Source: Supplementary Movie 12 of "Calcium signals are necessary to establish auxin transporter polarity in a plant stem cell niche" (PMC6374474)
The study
The authors image living Arabidopsis inflorescence shoot apical meristems (SAMs), stimulate them mechanically, and use calcium-blocking chemicals to ask how calcium relates to the position of the auxin transporter PIN1 and to microtubules.

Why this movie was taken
It belongs to the tests of whether a chemical treatment is reversible. The SAM expresses R-GECO1 (red), a reporter of cytoplasmic calcium that is brighter when calcium is higher. The dissected SAM was pretreated for 10 min with 2 mM BAPTA, which chelates calcium outside cells, then wounded with a pulled glass pipette and kept for 3 h on agarose. It was then put under the confocal microscope, water was added as the wash, and scanning started immediately. Single panel. The printed clock runs from 00:00 to 07:42, read as min:s; with 463 frames this is about 1 s per frame. The red line is a scale bar; its length is not stated for the movie. The wound site and the separate rounded outlines are not labelled.

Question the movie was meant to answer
What does cytoplasmic calcium do, when and where, in a BAPTA-pretreated, wounded SAM once water is added?

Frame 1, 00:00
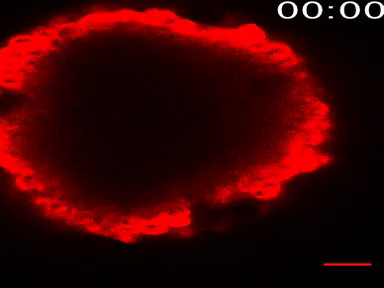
The inflorescence meristem is a dome of small, dividing cells that makes flowers at its flanks, and its surface layers carry auxin through PIN1. This optical section cuts the tissue as a broad ring a few cells thick, which could be the dome's flank or the stem tissue just beneath it. R-GECO1 reports free calcium in the cytoplasm. Resting plant cells keep that calcium near 100 nM, far below the level in the wall, so opening plasma-membrane channels lets calcium rush in. In other plant tissues, such as laser-ablated Arabidopsis roots, wounding triggers a rise that spreads between cells (PMC12187931). BAPTA binds wall calcium and removes the source for entry; the water wash should dilute it and tests whether the cells can signal again.

At the start of the wash, three hours after wounding, the peripheral cells already give strong, uneven R-GECO1 signal, saturated in places. That shows live, reporter-expressing cells, but one frame cannot separate raised calcium from high reporter level. Small dark areas inside some cells are probably vacuoles, which exclude the reporter. The dark core probably reflects poor light recovery from deep tissue or weak expression, so it says little about calcium there. A dim break in the lower flank, with faint outlines, may be the wound with dead or emptied cells, though other gaps in the ring make this uncertain. No wave can be judged yet.

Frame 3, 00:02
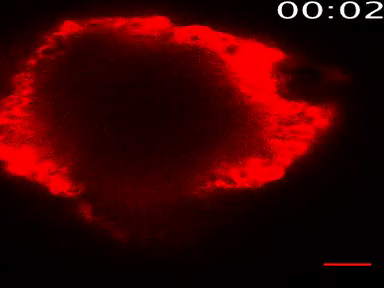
The meristem gives no readable calcium response in these first two seconds. Its cells hold the same uneven R-GECO1 pattern over the first second, then the whole outline of the dome changes within about one more. Walled plant cells are cemented to their neighbours and reshape by growth over hours, so the optical section has most likely moved to other cells through refocusing or a shift of the specimen as water went on. The stronger signal on one flank and the near loss of the lower flank therefore cannot be read as calcium rising or falling.

In this new plane, a block of saturated cells borders a dim, faintly outlined pocket on the upper right flank. These could be wound-edge cells with high calcium, but strong expression or a tangential cut through the surface layers would look alike. This second pocket makes the earlier placing of the wound in the lower flank less secure. BAPTA has probably had little time to leave the walls.

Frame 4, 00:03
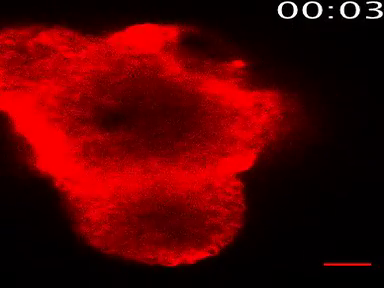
The meristem is still not giving a readable calcium response, because within this second the optical section has moved again and cuts different cells. The lower flank, nearly lost before, now carries a rounded lobe with its own R-GECO1-bright rim and darker centre, joined to the dome by a bright band. No plant organ grows that fast, so this is probably an existing young flower primordium brought into the plane. The stronger signal across the dome's interior most simply means a shallower cut through the expressing layers, although a calcium rise cannot be excluded.

The dim pocket appears to persist, still bordered by a block of saturated cells but displaced along with the tissue. It is thus probably a real structure: the wound, or a dim neighbouring organ. The lower lobe further weakens my first placing of the wound, since that gap may simply have been where this organ joins the dome.

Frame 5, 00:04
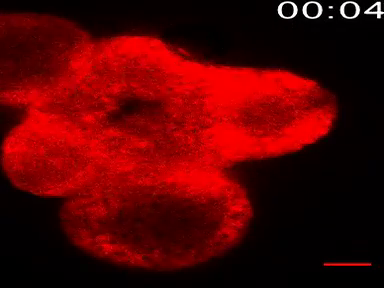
The meristem now shows its working layout, a central dome ringed by what are probably young flower primordia, but still no readable calcium response. Four rounded lobes join the centre; in Arabidopsis, PIN1-driven auxin maxima place such organs in a spiral over many hours, so their appearance within a second means the optical section has moved again. The lobe on the right supports this: where there was only a blurred haze beyond the flank, there is now a sharply bounded organ.

That organ's saturated rim and base could hold cells with raised calcium, but strong reporter expression or the new depth would look the same. The lower primordium keeps its brighter rim and dark core.

The dim pocket has almost gone, leaving a faint sliver, so my reading of it as the wound weakens; it was more likely part of an organ at another depth. A small dark patch in the dome's centre is another candidate, though poorly lit deep tissue could also explain it.

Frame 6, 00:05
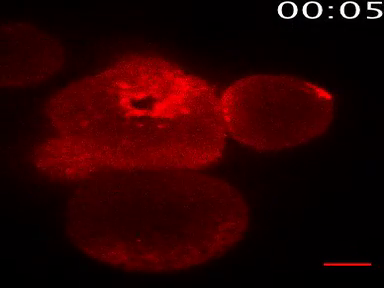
The dome now shows a probable wound: a small, sharply bounded dark hole where cells were probably killed or emptied, bordered by cells with the strongest R-GECO1 signal in the dome. It lies close to the dark patch seen a second ago, so that candidate gains support over deep, poorly lit tissue, and my earlier wound placings in the flank now look wrong.

The bordering cells may hold raised calcium through leaky or stretched membranes, but a curved surface at the hole or autofluorescence from damaged cells could add signal. The bright zone's straight lower edge follows the scan direction, so its shape may partly reflect a shift during scanning.

The dome and primordia dimmed together and now have separate outlines, which fits another change of plane, perhaps with lower gain, rather than a tissue-wide calcium fall. Bright spots on the right primordium's dome-facing edge and outer tip could be local calcium elevations. Without a stable earlier view, none can be called a response to the wash.

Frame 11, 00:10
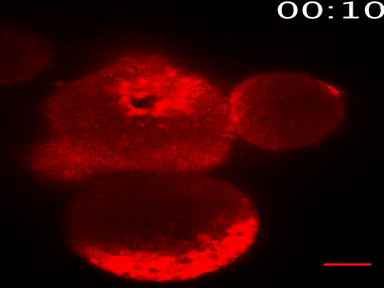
The lower flower primordium now gives the first convincing calcium response. Its outer flank, facing away from the dome, stayed dim for several seconds and then saturated with R-GECO1 signal within about one second, while the primordium and dome kept nearly the same outlines. Some refocusing continues, but a plane change alone would hardly brighten this one crescent so strongly, and reporter synthesis is far too slow. Dark spots within it are probably vacuoles or nuclei with less signal.

Calcium probably entered through plasma-membrane channels, perhaps opened by swelling or mechanical disturbance as water arrived, though release from internal stores is possible. If entry is the source, enough wall calcium is already available despite BAPTA. No bright path links this flank to the dome's hole, so a local trigger or a wave arriving from outside the plane fits better than spread from the hole through this section.

The hole and its bright border persist, strengthening the wound reading and making my single-scan-shift explanation less likely; the border's modest broadening could still be focal drift.

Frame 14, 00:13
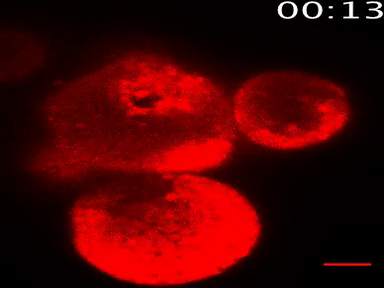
The calcium response is now spreading as a wave, and three organs have joined in within about three seconds. In the lower primordium, the R-GECO1 front crosses from the outer flank toward the dome, reaching the side nearer the right primordium sooner than the opposite side, and cells in the middle light up patchily; only an area facing the dome stays dim. The dome's nearest flank then begins to brighten at its outer corner and saturates a second later, and the right primordium lights along its lower and outer rim.

Such a moving front suggests that each responding cell helps trigger the next, probably through calcium-permeable channels, with plasmodesmata or wall-borne signals as possible relays. A dark cleft separates the organs here, so the wave may travel through their shared base below the plane, or incoming water may trigger each one separately. The cells around the hole hold their signal without sending out a front, so the wound is not its visible source. The tissue can clearly signal during the wash, but whether BAPTA had blocked this before is not shown.

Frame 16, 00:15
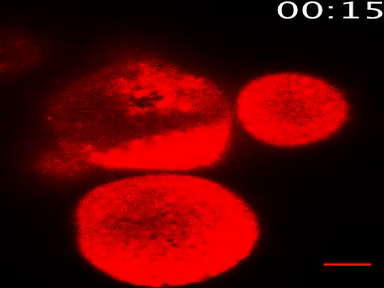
The calcium wave has now taken over both primordia and is crossing the dome toward the hole. The lower primordium's last quiet cells, facing the dome, light up within one second, completing a one-way crossing of that organ in about four seconds. The right primordium instead fills from its rim inward, its patchy middle closing a second later. Rim-first filling there fits a wave climbing the organ's flanks from a base below this plane, though water touching the outer surface could do the same.

In the dome, R-GECO1 signal runs quickly along the flank facing the lower primordium and more slowly inward. Its leading edge is sharp and scalloped at roughly cell scale, as if neighbours switch on one after another, which favours a regenerative relay over simple diffusion of calcium. A dim band still separates this front from the hole's bright border, so the wave is approaching the probable wound rather than leaving it.

No recruited region has visibly recovered: calcium entry or release probably still outpaces the pumps, although saturation would hide an early decline.

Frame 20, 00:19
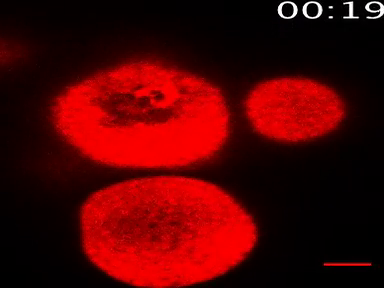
The calcium wave now wraps around the dome and closes toward its centre. R-GECO1 signal runs from the flank facing the lower primordium around the far flank within about three seconds, while the front moves inward more slowly. By the end, the upper flank has brightened too, leaving a shrinking dim pocket beside and below the hole. The dome thus repeats the right primordium's rim-first filling, as expected if a cell-to-cell relay climbs from the flanks toward the summit, though water-driven triggering at the surface remains possible. The distant organ beyond the dome also flares, more than doubling its signal at 00:16 before it slips out of the plane, so the response is not limited to the three main organs.

The hole stays dark inside its bright border, as dead or emptied cells would. The pocket's cells may simply be last in line, or wounding may have left them less able to respond; whether they light up next will help decide.

Both primordia have lost some saturation, the right one most. Pumps may be starting to clear calcium, but the right primordium's section also shrank and a small lobe beside the dome dropped out of view, so a shift of plane contributes.

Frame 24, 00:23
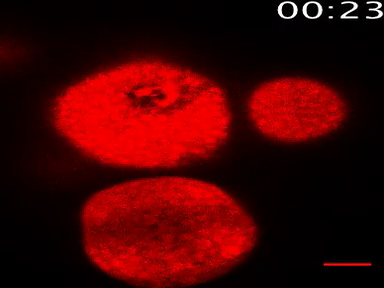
The calcium wave nearly completes its sweep of the dome while the organs that fired first recover. The dome's dim pocket fills from its outer side inward over about three seconds, so most of its cells were simply last in line and could still respond. Only a small dark patch and a thin arc beside the hole's bright border stay low. These cells may be dead or unable to respond, although part of the arc may already be recovering.

In the lower primordium, R-GECO1 signal falls steadily within an unchanged outline, which favours real calcium clearance over the plane shift I raised earlier. Calcium pumps and exchangers are probably returning it to the wall and vacuole as entry wanes. The middle is dimmest although the outer flank fired first, so decline does not simply follow firing order; a smaller rise or deeper tissue there could explain this.

The dome's flank between the two primordia now dims raggedly, cell by cell, suggesting that recovery is starting there too.

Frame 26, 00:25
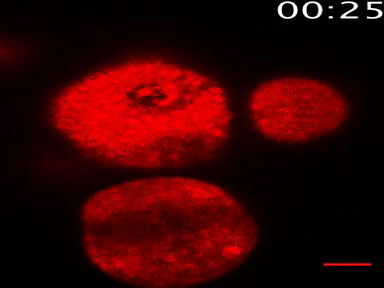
The dome is now entering recovery, and its calcium decline spreads as a ragged trailing edge behind the wave. R-GECO1 signal falls first on the flank facing the lower primordium, the part of the dome that fired first. Over two seconds the dim zone extends along that flank and inward, while the middle stays saturated. Both primordia and this flank began to dim roughly 6 to 10 seconds after firing, which suggests that each cell runs a self-limiting transient: entry probably shuts off and pumps and exchangers win. Photobleaching would not follow firing order like this.

Some cells within the dimming flank stay bright beside dim neighbours, and a small group on the lower primordium's outer side stays high as its middle darkens, so clearance or continuing entry differs locally. The right primordium now fades within a nearly constant outline, favouring clearance there too.

Patchy dimming beside the hole also widens toward the upper flank, making recovery there more likely than cells that never responded. The hole itself remains dark.

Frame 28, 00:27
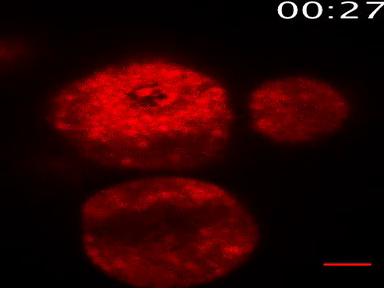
The dome's recovery now sweeps inward from its flanks, retracing the path of the calcium wave. The flank facing the lower primordium fades almost fully, and within two seconds the far flank, which fired next, follows it down. The saturated middle shrinks and breaks into a mosaic of bright and dimmer patches at roughly cell scale. Because the outlines hold steady, this is real loss of R-GECO1 signal. The far flank's delay of roughly 8 to 10 seconds after firing supports a self-limiting transient in each cell. A few isolated spots stay bright in the faded flank, so some cells probably clear calcium more slowly or keep admitting it.

Both primordia keep falling. The lower one retains most signal in the band facing the dome, which fired last, but also in outer-side patches that fired early, so timing alone does not set recovery.

The hole's bright border persists. The patchy area toward the upper flank does not clearly widen further, so my reading of it as early recovery remains uncertain.

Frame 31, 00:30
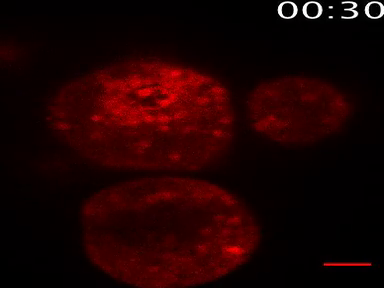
The dome's calcium recovery now closes in on the hole, as the wave did before it. The far flank goes fully dim within about two seconds. The R-GECO1-bright zone then shrinks to cells around the hole and toward the flank nearest the right primordium, and even these fall below saturation. Late-firing regions are therefore mostly the last to clear, as a timed transient in each cell predicts. Cells at the hole may also stay high because damaged membranes leak calcium.

As the shared signal drains, scattered spots of roughly cell size hold their places in the faded flanks. These are probably individual cells with prolonged entry or slower pumping, although higher reporter expression could contribute. One outer-side spot in the lower primordium stays very bright while most of that organ fades, and a small cluster persists at the right primordium's dome-facing edge.

The area above the hole stays comparatively bright, weakening my earlier suggestion of early recovery there.

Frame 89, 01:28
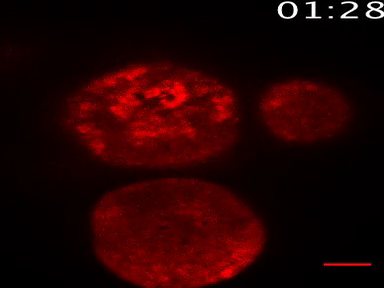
The dome finishes its first calcium transient, and then all three organs begin a slower second rise. By 00:40 the dome's cells have returned to low R-GECO1 signal except at the hole, so pumps and exchangers can clear the load. The hole's border then brightens again from about 00:47, most on the side toward the right primordium, and tops out near 01:18. Signal that falls and returns weakens my autofluorescence idea and fits renewed calcium entry in stressed but living wound-edge cells.

Single dome cells light up sporadically from about 00:50. From about 01:05 many more join, and over the next 20 seconds they grow into clusters with dim cells between them. No continuous front links them to the hole, so cells probably fire locally and recruit some neighbours, perhaps as excitability recovers and BAPTA washes out. The dome's and right primordium's sections narrow, so focal drift may add to the change, but it explains this mosaic poorly.

Both primordia rise as well. By 01:28 the lower one has nearly doubled its signal in its middle and gained about half on its brighter outer flank, while the right one's general level is up by about half, with brief local spots on top. The organs thus still rise together, but slowly and without a front. A shared influence such as continued wetting or BAPTA dilution could cause this, though the drift in plane may exaggerate it.

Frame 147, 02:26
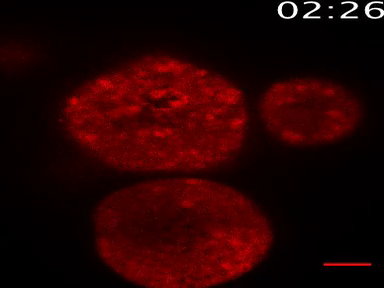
The dome's second calcium episode reaches a broad peak, then breaks down into scattered single-cell activity. R-GECO1 clusters enlarge and partly merge, and tissue below the hole peaks near 01:40. The dome's overall level then stays close to its maximum from about 01:40 to 02:05, because later regions take over: the upper flank peaks around 02:00 and the flank facing the lower primordium is still rising at the end. By 01:57 the clusters have blurred into a more even signal dotted with cell-sized bright spots. This rise takes tens of seconds and has no sharp front, unlike the first wave, so cells are probably firing out of step, with weaker recruitment of neighbours. One lower-flank cell peaks around 01:48 and is back near its surroundings within ten seconds, which fits a brief transient.

The hole's border thins and falls back to about its level before it rebrightened, so its renewed calcium rise was also temporary. The adjoining dark patch now reads as part of the same irregular gap, probably more dead or emptied cells.

Both primordia hold a plateau until about 02:05 to 02:15 and then decline. The right one gains discrete spots, mostly near its rim, while the lower one stays patchy on its outer flank. The dome and right primordium sections widen and a faint organ appears beyond the dome, so a deeper plane or slight swelling may contribute to the right primordium's darker centre and some loss of contrast.

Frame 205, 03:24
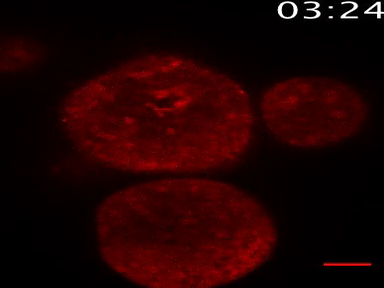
The dome settles from its second calcium episode into sparse, asynchronous signalling. R-GECO1 signal falls gradually over about a minute, by more than a third on the flank toward the right primordium but only by about a tenth on the flank facing the lower primordium, which rose last. It leaves isolated cell-sized spots, two of them prominent below the hole by the end. Most spots differ between views ten seconds apart without any travelling front, so cells probably fire brief transients that rarely recruit neighbours. The dome widens slightly and the faint distant organ becomes clearer, so a deeper plane may explain part of the darkening centre; bleaching could add to it.

The primordia follow their own timing. A cluster at the lower primordium's dome-facing edge swells toward 02:55 and shrinks over the next ten seconds, while its outer flank stays patchy. The right primordium loses its rim spots by 02:45, then regains a few, so its cells can still signal.

The hole's border fades by nearly a third, about as much as its surroundings, while remaining brighter than they are. Its renewed rise has therefore passed. Sustained leak in wound-edge cells could hold the excess, but steady autofluorescence is again possible.

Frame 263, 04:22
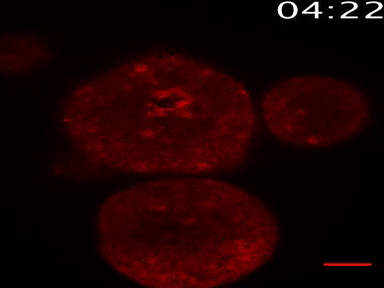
The meristem stays in sparse, asynchronous calcium signalling, with cells firing alone or in small groups and no wave re-forming. The two prominent R-GECO1 spots below the hole are gone within about ten seconds. Others then appear between the hole and the upper flank, and a patch on the flank away from the right primordium stays raised for over 20 seconds, from about 03:53 to 04:17, then fades. Because the outlines hold nearly steady, refocusing poorly explains these scattered changes. Neighbours may be less excitable after the large transients, or each local rise may be too small to recruit them.

The right primordium is almost quiet at 04:12, yet one rim spot fires by 04:22, so its cells remain responsive. The lower primordium's outer flank stays raised and patchy, while a central spot lasts tens of seconds.

Background signal falls slowly everywhere, through calcium clearance, bleaching or both. The hole's border persists and gains a patch on its lower side from about 04:12, so some wound-edge cells are probably admitting calcium again, though steady autofluorescence could account for the rest of the border.

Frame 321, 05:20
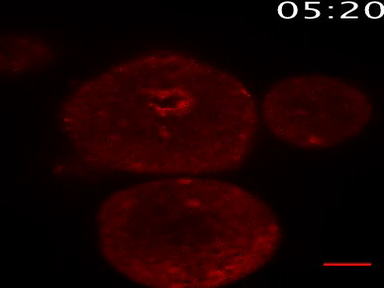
The meristem's asynchronous calcium signalling thins further, but its cells remain able to fire, and some fire twice. The dome starts only about a third as many clear local R-GECO1 rises as in the preceding minute. One spot on the lower flank around 04:51 lasts less than ten seconds, and one on the upper flank lasts about 20 seconds around 05:01, neither recruiting neighbours. A small spot below the hole fires from about 05:01, fades to background by 05:16 and is bright again by 05:20. The same cell, or a close neighbour, has probably fired twice within 20 seconds, so recovery of excitability can be quick.

The right primordium is almost quiet by 04:51, then lights up again from about 05:10 at the rim position that fired at 04:22, a repeat after about 50 seconds, as expected if pumps reset calcium and channels regain excitability. The distant organ holds a bright spot from about 04:46 to 05:11. The lower primordium's outer flank keeps shifting patches, and two new spots appear toward the dome by 05:20.

The hole's border loses the patch on its lower side after about 25 seconds, which marks that patch as a passing calcium rise in wound-edge cells. The rest keeps its shape while other signals come and go, which fits sustained leak or autofluorescence.

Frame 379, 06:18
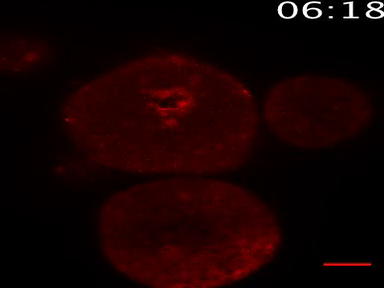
The meristem stays at a low rate of local signalling, and its longest-lasting new calcium rise is now beside the wound. The spot below the hole fades by about 05:31. At about 05:46 a different R-GECO1 spot lights closer to the hole's lower border and is still raised at 06:18, dipping near 05:58 and recovering by 06:10, while the rest of the dome dims and evens out. A new rise against a falling background points to calcium entry or release in a living cell or small group at the wound edge, and the dip suggests two overlapping rises. The border itself hardly changes, so the rise is local rather than a refocusing of the wound.

Elsewhere, cells still fire alone. Two upper-flank spots at 05:49 are gone ten seconds later, whereas one in the lower primordium lasts about 20 seconds before ending. The right primordium's rim spot ends near 05:41 after about half a minute, and a different rim position then glows weakly until just after 06:00. The distant organ gains a spot by 06:18. Dome and primordia start about as many clear local rises as in the preceding minute, so the slow loss of background cannot simply mean that cells are falling silent; bleaching may contribute.

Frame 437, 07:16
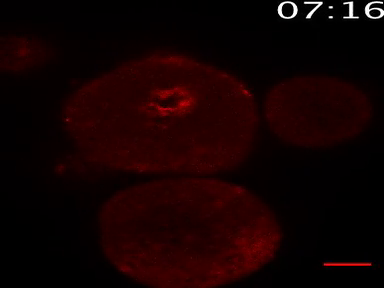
The meristem holds at a low level of asynchronous calcium signalling, and its quietest organ becomes active again. The cell or small group below the hole loses its R-GECO1 signal by about 06:24, after nearly 40 seconds. Its rise was therefore a prolonged transient, and pumps beside the wound can still clear calcium. The hole's border stays bright throughout, which fits sustained leak or autofluorescence better than repeated firing.

In the dome, a lower-flank spot at 06:28, then one at the lower edge and one on the upper flank at 06:47, each disappear within about ten seconds without recruiting neighbours. The right primordium lights an interior spot from about 06:43 that fades by 07:08, and a rim spot at 06:57 at the position that glowed just after 05:47, so cells there can probably fire again after about a minute. The dome starts about half as many clear local rises as in the preceding minute, whereas the lower primordium starts as many as before, so signalling is waning mainly in the dome.

The lower primordium's active outer flank contracts toward one side, while single spots arise near its dome-facing edge. Neighbouring cells there probably share a longer-lasting stimulus or slower clearance.

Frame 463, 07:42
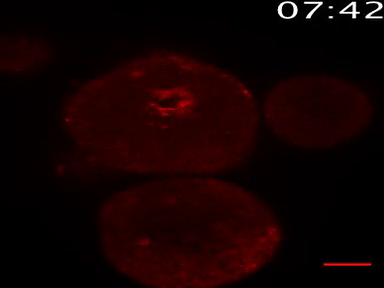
The meristem ends the recording with cells still firing alone, and one dome cell now shows the shape of a single transient. This cell, or a very small group, on the lower flank begins to light at about 07:22, peaks at 07:26, has lost half its rise by 07:31 and is gone by 07:42. Channels probably open briefly, then pumps clear the load; the half-height duration of about eight seconds is close to the roughly ten seconds that dome cells took in the first wave. Its neighbours stay dim, so a cell can be excitable without the tissue relaying its signal.

By 07:42 new spots light on the upper flank and inside the lower primordium, whose outer-flank activity recedes toward the rim. The right primordium stays almost quiet, and the distant organ's spot ends by about 07:35.

The hole's border persists, as sustained leak or autofluorescence would. These cells clearly signal during the wash, but without a pre-wash recording the movie alone cannot show that BAPTA's block was reversed.

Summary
The inflorescence meristem keeps cytoplasmic calcium low with pumps and exchangers, so opening channels to the wall or internal stores gives a fast rise, which R-GECO1 reports. Until about 00:05 the optical section kept moving, so brightness then says little about calcium. At about 00:10 the lower flower primordium's outer flank fired. By 00:15 a wave had filled both primordia and entered the dome; a distant organ flared at 00:16, and by about 00:23 the wave had closed in around a dark hole, probably the wound. Each place began to recover within about ten seconds and stayed above half-height for roughly 9 to 14. The dome recovered in firing order, the lower primordium hardly so, and the dome away from the hole was low by 00:40. From about 00:45 all three organs rose again, slowly and without a sharp front. The dome's mosaic stayed near its maximum from about 01:40 to 02:05, then subsided over the next minute or two. Until 07:42 cells fired singly or in small groups, for roughly 7 to 25 seconds, over a falling background. New events became rare in the dome but continued in the lower primordium. The hole's border faded with the tissue but stayed brighter than it, through sustained calcium leak, autofluorescence or both.

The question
The movie answers partly. After water was added, cytoplasmic calcium rose in a tissue-wide wave that began in the lower primordium (00:10), swept the right primordium and dome (00:12 to 00:23), then receded (00:25 to 00:40). A slow second rise in all three organs followed (00:45 to about 02:10), then asynchronous local transients to the end. The wave approached the probable wound instead of leaving it, unlike the wave in the study's untreated, freshly punctured meristem (Movie 7). It was also much faster than the spontaneous waves of Movie 1, which take minutes to cross, so it more probably answers the wash than marks a resumed slow rhythm. Swelling in water is a plausible trigger: hypo-osmotic swelling gives a cytosolic calcium transient in Arabidopsis, promoted by the channel MSL10 (PMC9625087). These cells can therefore signal during the wash, three hours after wounding. Reversal of BAPTA's block is not shown: the recording has no stable pre-wash period and no water-only control. The study's Movie 6, in a different meristem during BAPTA, shows no wave in half an hour, which fits a block but is not this sample. The unstable first seconds, the drifting plane, saturation and the unlabelled wound also limit the reading.

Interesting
First, the wave crossed the lower primordium in one direction but filled the right primordium and dome from rim to centre, and it jumped dark clefts. The organs look joined in the section at 00:04, so it may climb from a shared base, or water may trigger each surface separately. I am fairly sure of the pattern but unsure of the route. Fast volumetric imaging, with water applied to one organ, would separate these.

Second, the tissue changed from a coordinated wave, through a slow mosaic rise, to cells firing alone. Neighbours may become less excitable, or single rises may be too small to recruit them. Single positions fired again after 20 to 60 seconds, so the individual cells probably recover. I am confident of the change, not its cause. Repeated local stimulation at set intervals, with channel or plasmodesmal inhibitors and a ratiometric calcium sensor, would test it.

Third, the hole's border stayed brighter than its surroundings while a spot beside it rose for nearly 40 seconds (05:46 to 06:24). Living wound-edge cells may leak calcium yet still clear local rises. I am fairly sure of the transient, but unsure about leak. Viability dye, spectral imaging and reporter-free wounded controls would separate leak from autofluorescence.

